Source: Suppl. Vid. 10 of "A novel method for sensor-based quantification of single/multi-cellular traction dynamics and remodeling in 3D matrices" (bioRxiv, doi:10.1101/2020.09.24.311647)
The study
The authors build a microfabricated silicone (PDMS) sensor that holds a tiny collagen tissue between two grips, and use it to measure the force cells exert in 3D and the stiffness of the tissue.

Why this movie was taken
It is the co-culture specimen, a model of a tumour microenvironment. FET human colorectal carcinoma cells and CAF05 human colorectal cancer-associated fibroblasts are mixed in rat-tail collagen I, which spans the gap between the grips. The label "Fixed grip" is on the left and "sensing grip" on the right. The sensing grip is attached to a soft spring, so its displacement reports force along the horizontal axis; the other grip is held by a much stiffer spring. Single-panel transmitted-light (phase contrast) view, with no fluorescent markers. Frames are 5 min apart; the printed clock runs from 01:00 to 24:25 hrs. Scale bar 50 µm.

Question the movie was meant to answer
How do the cancer cells and fibroblasts arrange themselves and behave in the collagen over about a day, and what happens, if anything, to the tissue and the distance between the grips?

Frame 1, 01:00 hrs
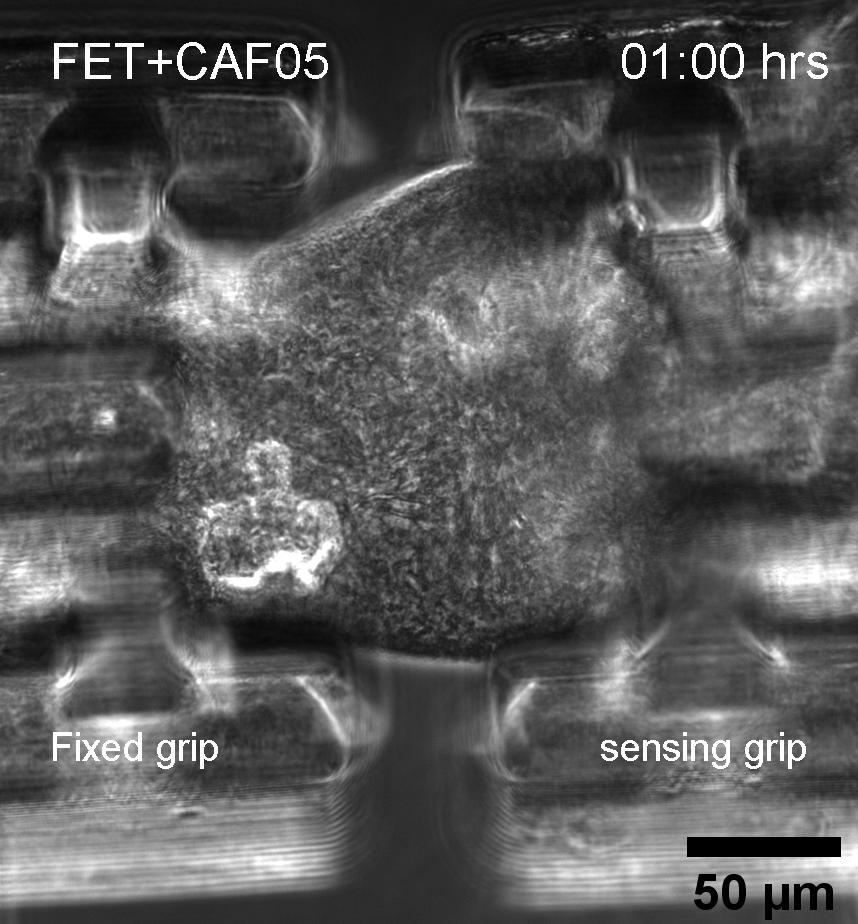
Colon carcinoma cells (FET) and cancer-associated fibroblasts (CAF05) share a collagen I gel anchored to two grips, a miniature of tumour stroma. Fibroblasts normally attach to collagen fibrils through integrins and pull on them with actomyosin. Carcinoma cells of epithelial type tend to hold together through cell-cell junctions. Because the fibrils form a connected network, local pulls add up across the gel and can draw the softly sprung sensing grip toward the much stiffer fixed one. The experiment asks how the two cell types arrange themselves, and whether their combined traction compacts the tissue and narrows the gap.

At one hour the gel already bridges the grips as a fine, mostly unaligned fibril mesh, and its free edges still bulge or run straight rather than curving inward, so there is little sign of compaction. A lobed, refractile cell group about 45 µm wide sits near the fixed grip. It is probably a FET cluster, though without markers its identity is a guess. Hazy bright patches toward the sensing grip may be cells outside the focal plane. No spindle-shaped fibroblast is clearly visible. A few short fibril streaks lie beside the cluster, perhaps early pulling or simply how the gel set. One frame cannot give force; the present gap, roughly 45 µm, is the reference.

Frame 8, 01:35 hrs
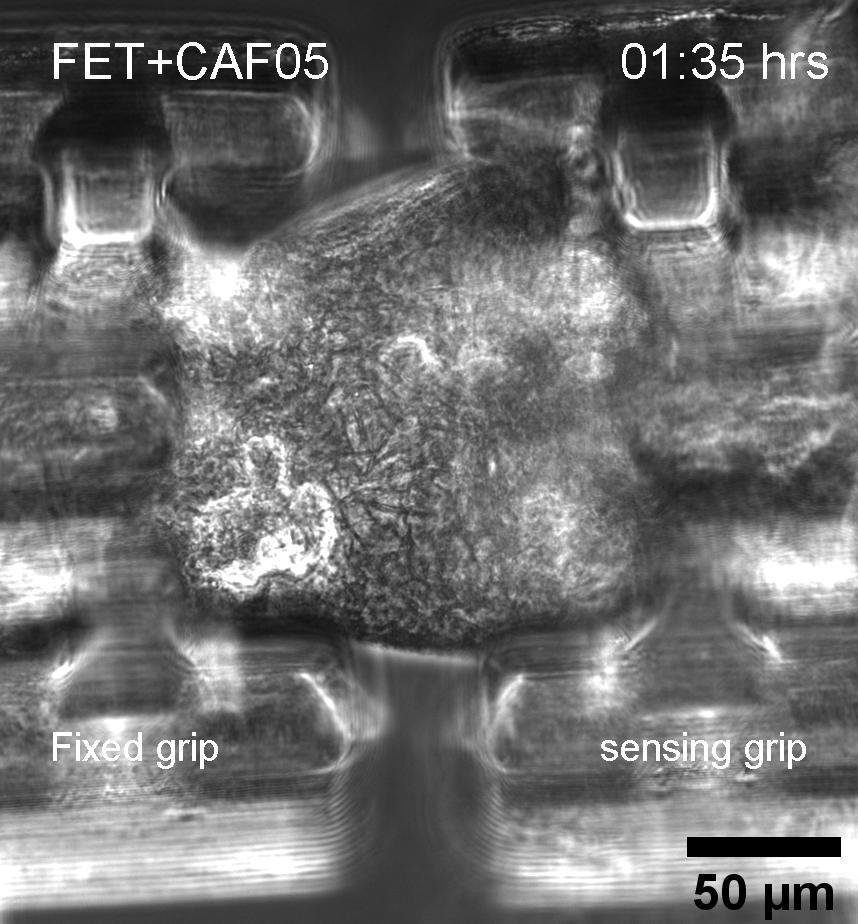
The cells are now pulling on the collagen hard enough to move the spring: over 35 minutes the gap between the grips narrows by about 2–3 µm, almost all of it from the sensing grip. The steady inward drift points to sustained contraction, probably actomyosin tension passed through integrins into the connected fibrils.

The matrix reorganizes where it shortens. In the lower half, the gel next to the sensing grip rides along with its grip, while a strip about 40 µm wide beside the putative FET cluster takes up nearly all the shortening. There the few streaks grow into a fan of thicker, darker fibril bundles reaching into the middle of the gel, and fibrils along the upper free edge become streaked parallel to it. This strengthens the earlier guess of early pulling, since local traction bundles and aligns fibrils, although a small focus change could sharpen them too.

The cluster keeps its lobed outline and stays put, so its cells remain together. A bright curved edge appearing in mid-gel may be a cell spreading or entering focus. CAFs are the likely main pullers, but none is identifiable yet, and a companion specimen with FET cells alone also narrows its gap, so the carcinoma cells may pull as well.

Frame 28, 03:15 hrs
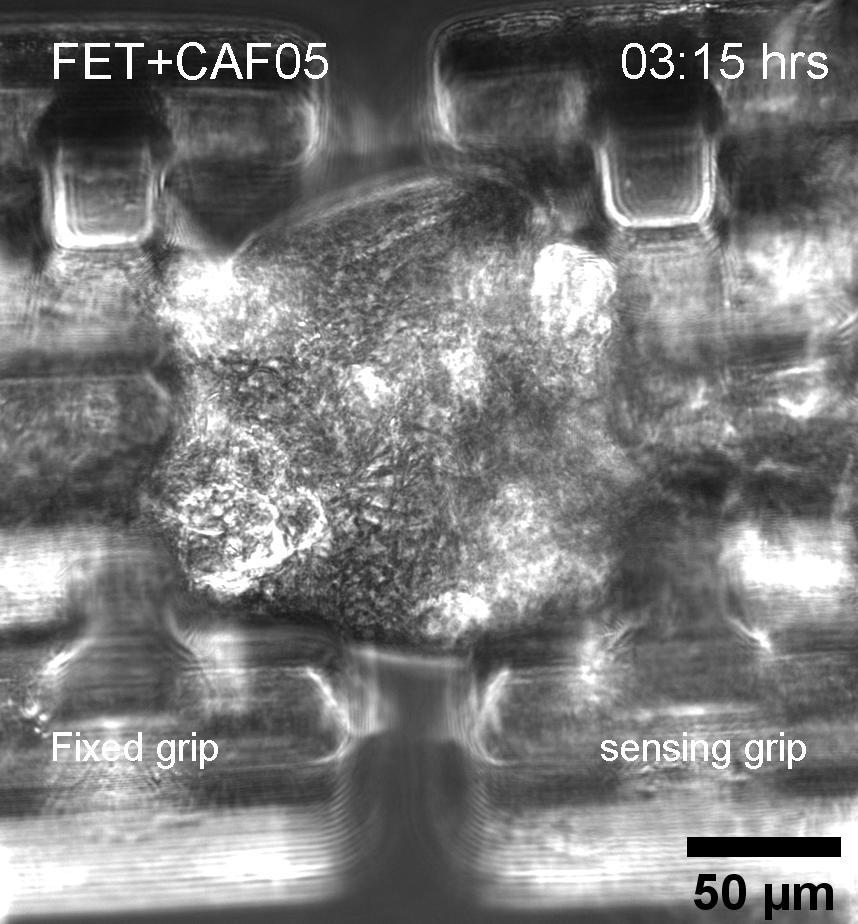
Contraction continues but slows: the sensing grip moves another 3–4 µm inward in 100 minutes, against about 3 µm in the previous 35, while the fixed grip drifts only about 1 µm. The tissue still bears tension, and pulling may be approaching balance with the spring and stiffening matrix. Near the sensing grip the gel's upper corner draws in and its free edge rounds off, consistent with compaction or partial loss of attachment there.

Cells are also rearranging. A hazy patch beside the sensing grip resolves into a compact, rounded mass about 25 µm wide, probably a FET aggregate, though it may partly be coming into focus. From about 02:25, a bright body travels roughly 20 µm along the lower free edge toward mid-gap, much farther than the grip moves, suggesting active migration. The putative FET cluster stays together as its lobes remodel, with the fibril fan still beside it. The mid-gel edge becomes two rounded bodies, so spreading looks less likely.

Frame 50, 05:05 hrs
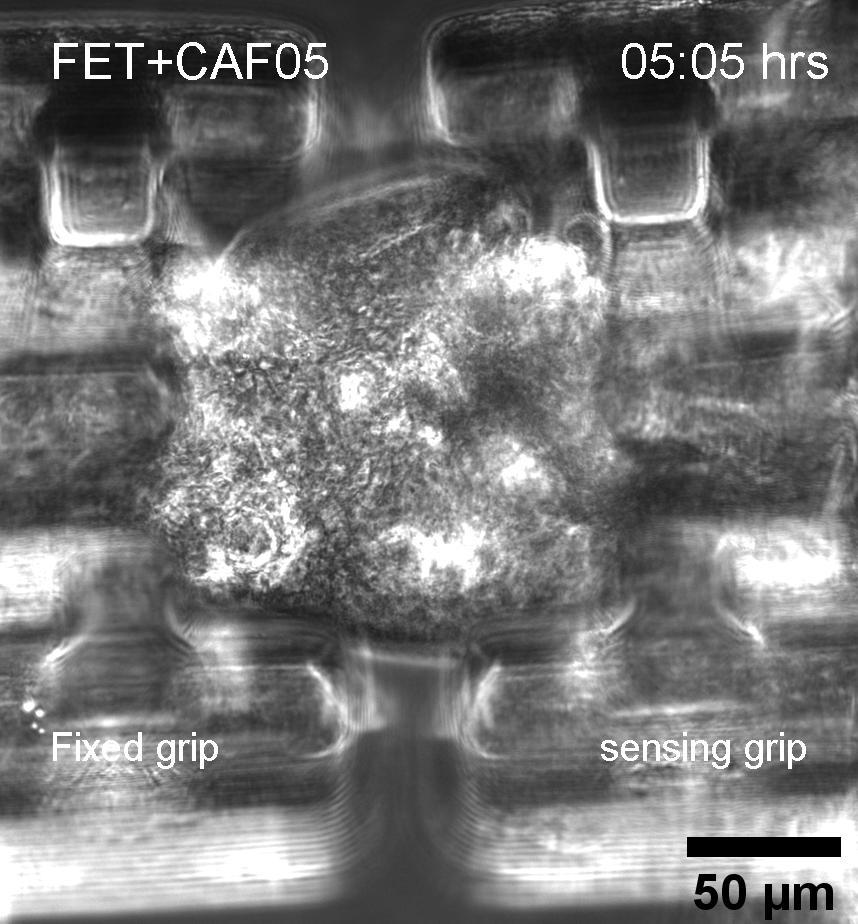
The tissue still pulls the sensing grip inward, but more slowly: about 2–3 µm in 110 minutes, with the fixed grip nearly still. Actomyosin tension is probably approaching balance with the spring and the stiffening collagen.

The cells rearrange more than the grip moves. The bright body at the lower free edge moves roughly 15–20 µm into the gel and broadens by about 04:10, consistent with invasion or migration. A second bright body condenses above it from haze. The rounded mass beside the sensing grip loses its smooth outline and extends toward mid-gap, with faint rounded protrusions at its border, perhaps blebs or spreading cells; this weakens its identification as a compact FET aggregate.

The putative FET cluster loses its distinct lobes after about 04:10, leaving a smaller ring in granular material. Its cells may be merging or spreading, but the fibril fan fades too, so focal drift could contribute. A thin streak parallel to the upper edge is probably a tensioned fibril bundle or an elongated fibroblast.

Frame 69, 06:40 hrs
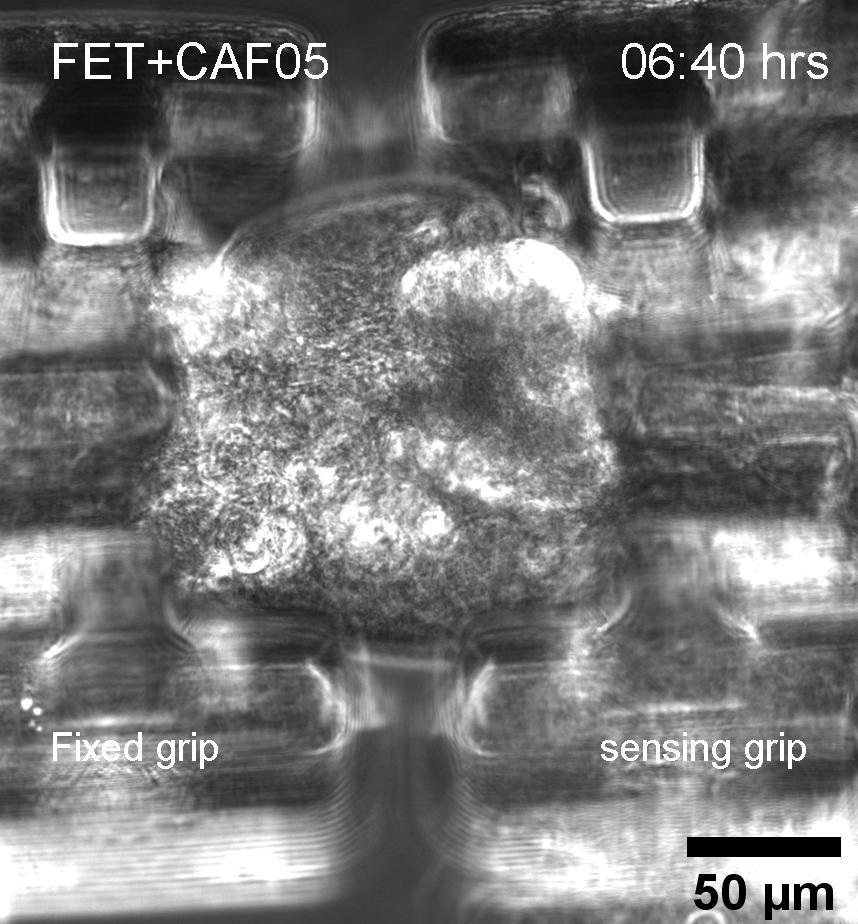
The tissue still shortens slowly, with the sensing grip gaining about 2 µm in 95 minutes and the fixed grip nearly still, so tension persists close to balance.

The main change is local condensation beside the sensing grip. The material there gathers into a domain about 60 µm across, its upper border sharpening into a smooth dome by 05:50 while a bright body below lengthens into an oblique lower margin. This could be carcinoma cells tightening into an aggregate, or fibroblasts compacting cells and collagen together; the dark centre may be phase shading in a thick mass. The upper free edge draws in a few micrometres and its streak fades, consistent with fibrils relaxing or moving out of focus.

The rounded protrusions there persist throughout, one shifting 10–15 µm away from the grip post, so whole rounded cells now seem likelier than short-lived blebs. The lower bright body spreads toward the fixed grip and resolves into rounded units, suggesting several cells.

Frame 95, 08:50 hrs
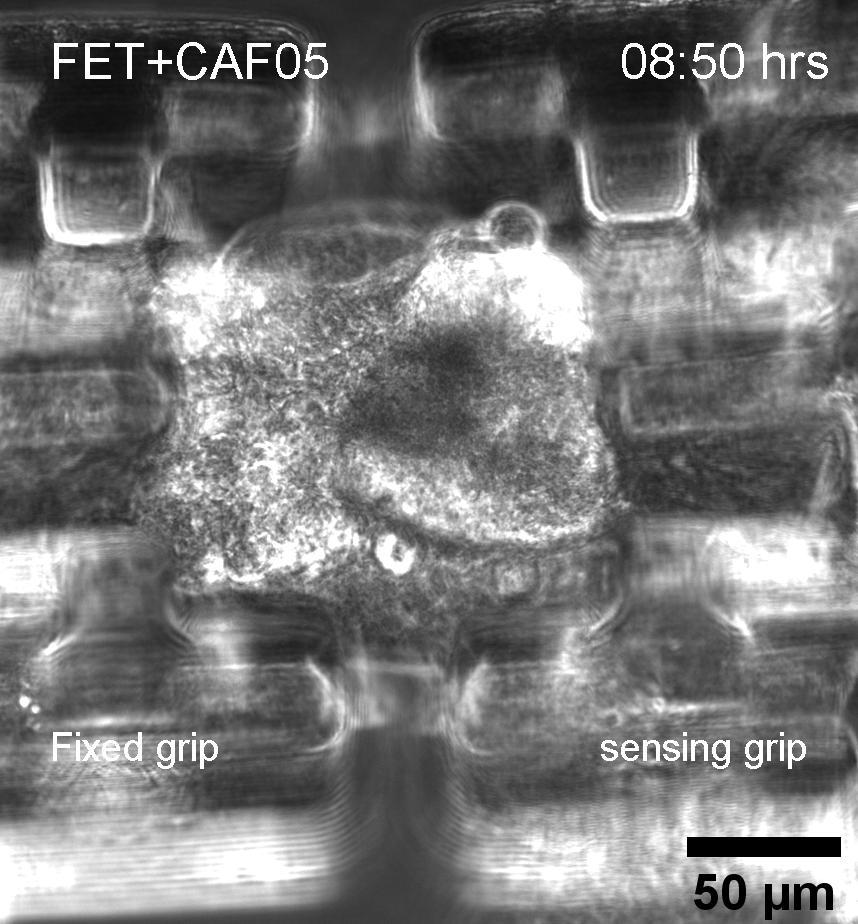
The dense domain beside the sensing grip becomes a continuous, sharply bounded mass. Its tapered front extends toward the fixed grip, and its lower margin advances roughly 10–15 µm into the gel. Now about 85–90 µm across, it has not simply tightened, as I suggested earlier; it is probably also gathering or flattening over neighbouring cells and collagen, though some of its boundary may have come into focus. A refractile rounded cell just below it shifts about 15 µm in the direction of that advance, so it may be pushed rather than migrating.

The upper matrix remodels too: from about 07:45 a thin strand extends from the dome toward the fixed side, and denser material separates from the faint outer edge. Tensioned fibrils or an elongated CAF could explain this.

One protrusion rounds into a sphere about 18 µm wide and persists over an hour, favouring a whole cell, while its neighbours flatten along the dome. The sensing grip gains another 2–2.5 µm inward, so contraction continues slowly.

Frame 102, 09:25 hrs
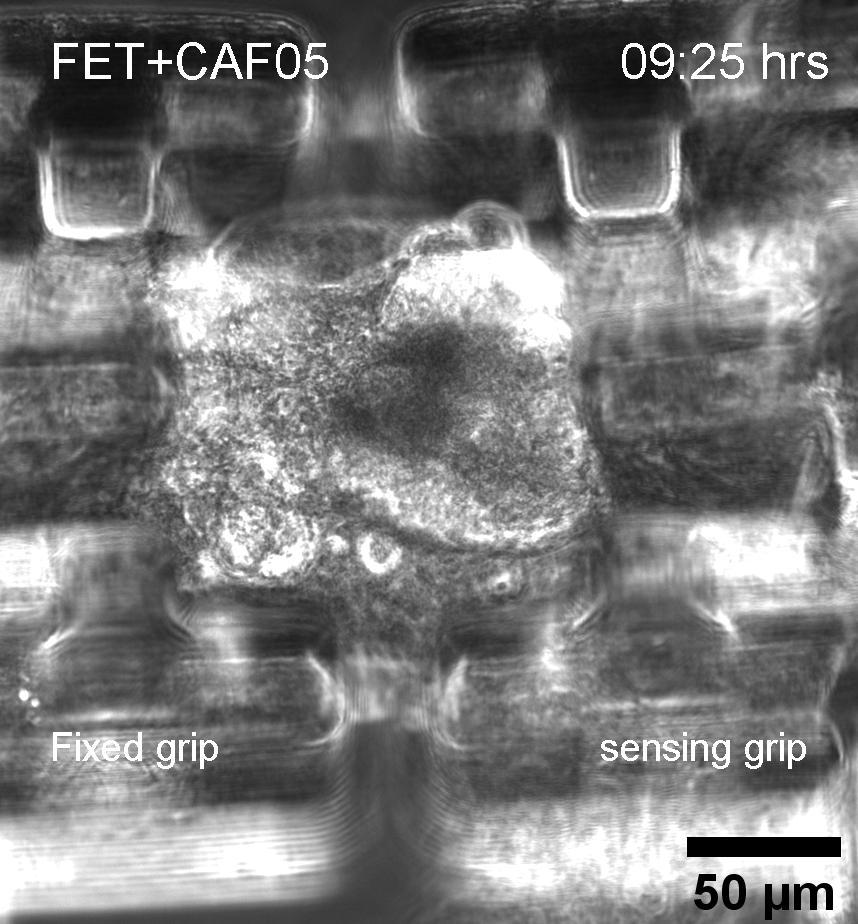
Contraction surges: the sensing grip moves about 5–6 µm inward in 35 minutes, more than twice its gain over the previous 130, while the fixed grip stays put. The onset is abrupt. Nearly half of the shortening comes in the first 10 minutes after 08:50, and the pace then falls to about 0.6 µm per five minutes. Focus and brightness do not change at the onset, so the movement is real. A break this sharp suggests a sudden extra pull, or a restraint in the collagen or on its surroundings giving way under tension already present. My earlier reading that tension was settling near balance with the spring now looks incomplete.

The dense mass behaves as one stiff block: its body, and even its tapered front, move 5–6 µm with the grip. The looser gel between that front and the fixed grip takes up nearly all the shortening, roughly a tenth of its length. The tissue keeps pace with each grip where it meets it, which argues against slip there. The refractile cell beneath the mass shifts the same way, consistent with passive transport.

Near the lower fixed side, within this compacting zone, granular material resolves into a rounded, lobed group roughly 35 µm wide, possibly a FET aggregate tightening or coming into focus. On the dome, the sphere sinks partly into the mass while a second lobe swells beside it, perhaps a cell rounding up or a large bleb.

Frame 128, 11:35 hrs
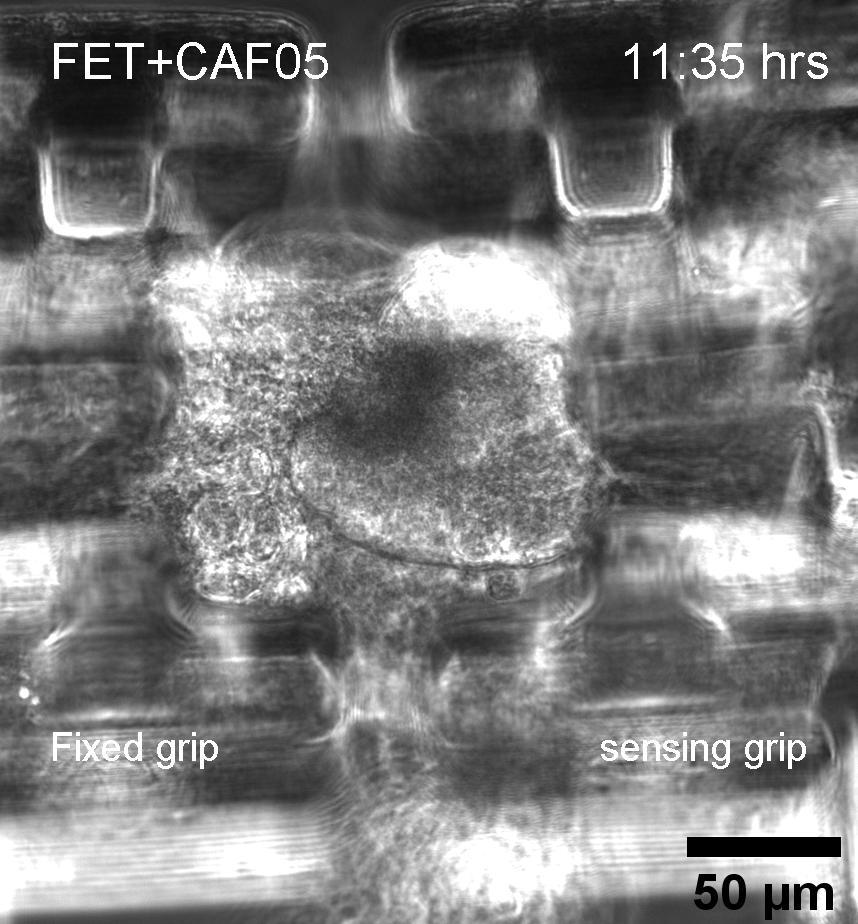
The cells are sorting into fewer, smoother groups while contraction eases. The gap narrows about 3 µm in 130 minutes, but two-thirds of that comes by 10:00 as the surge dies away; after that it changes by less than 1 µm. The grip stays drawn in, so the tissue still holds its tension, and pull and spring are close to balance.

The dense mass takes in its surface cells. The sphere and its neighbouring lobe persist on the dome to 10:50, sinking steadily, then flatten into a smooth outline by 11:35, probably through cell-cell adhesion. Over the last 20 minutes the tapered front becomes a sharp, rounded edge about 10–15 µm nearer the fixed grip. In other aggregates, cohesion and cortical tension produce such edges, but refocusing may exaggerate this step.

The refractile cell drops about 13–15 µm toward the lower free edge by 10:30, then crosses to the lobed group, touches it by 10:55 and flattens into a lobe at its corner by 11:35. The grip hardly moves meanwhile, so my passive-transport reading now looks doubtful. Active migration is likelier, though flow could carry a loosely attached cell.

From about 10:05 a loose fibrous or granular sheet spreads into the channel below the tissue, first along the sensing grip. It could be collagen or spreading cells; nothing in it is clearly a cell.

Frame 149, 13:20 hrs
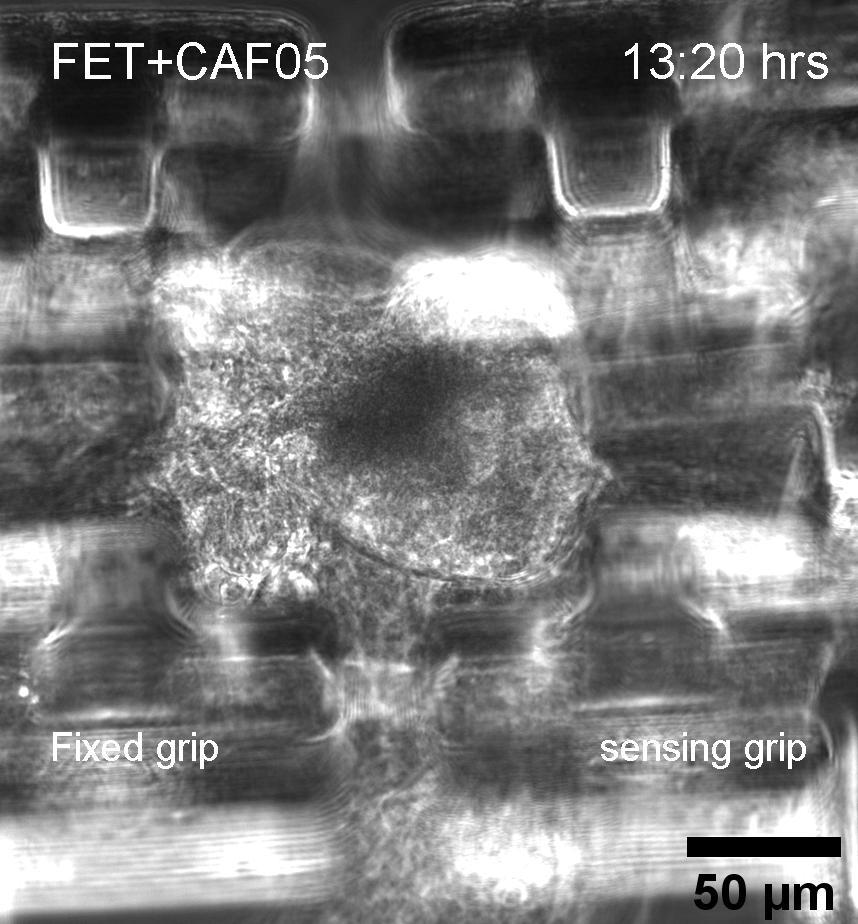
The two dense groups are closing into one continuous tissue, while net shortening almost stops: the sensing grip gains only about 1 µm in 105 minutes. The grip stays drawn in, so the cells still hold their tension, with their pull again near balance with the spring.

The mass beside the sensing grip loses its sharp front where it meets the lobed group. That edge is still traceable at 12:30, then breaks up, as do the group's ring-like outlines by 13:20. Carcinoma cells may be joining through cell-cell adhesions, or the mass may be overlapping the group; focal drift could contribute, but the lower margin stays crisp. That margin advances about 5 µm toward the lower free edge while the dome sinks a few micrometres, so the mass is being reshaped as well as merging.

A small rounded cell beneath the mass flattens along its margin by 12:10 and is no longer distinct by 13:00, probably spreading onto it or being incorporated. No spindle-shaped CAF is identifiable.

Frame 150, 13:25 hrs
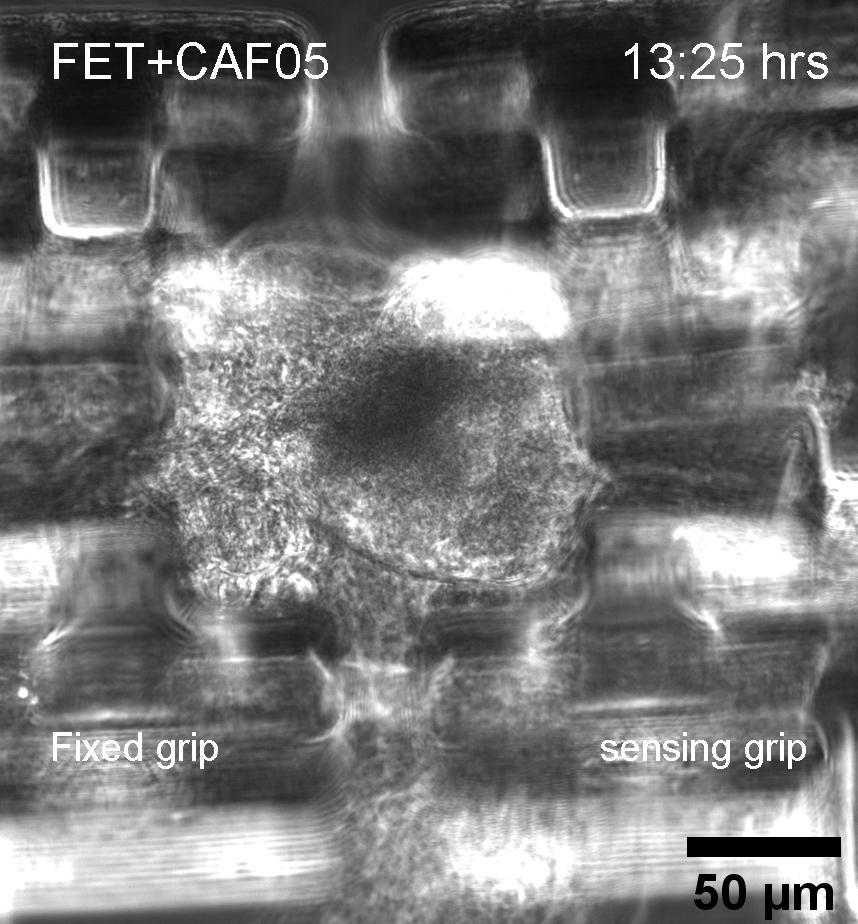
The tissue shortens in a quick step: the gap narrows by about 1.2–1.5 µm in five minutes, at least twice its net change over the previous 105, while the fixed grip barely moves. My earlier reading that shortening had nearly stopped now looks like a pause.

The sensing grip moves as a whole, its post and lower end alike, so it is not tilting. The tissue follows unevenly. The dome keeps up with the post, but the pointed attachment lower on the sensing side moves only about 0.8–1 µm, so the grip closes in on the tissue there and that attachment slackens slightly. The rest of the displacement falls off gradually toward the fixed grip, so the shortening is spread through the tissue. A step this quick suggests a burst of actomyosin contraction, or yielding of collagen or of an attachment. Brightness and focus do not change, which makes an optical cause unlikely, but one interval cannot separate the others.

The mass keeps its overall shape and lower margin. The ring-like outline at the base of the lobed group fades further, consistent with continued merging.

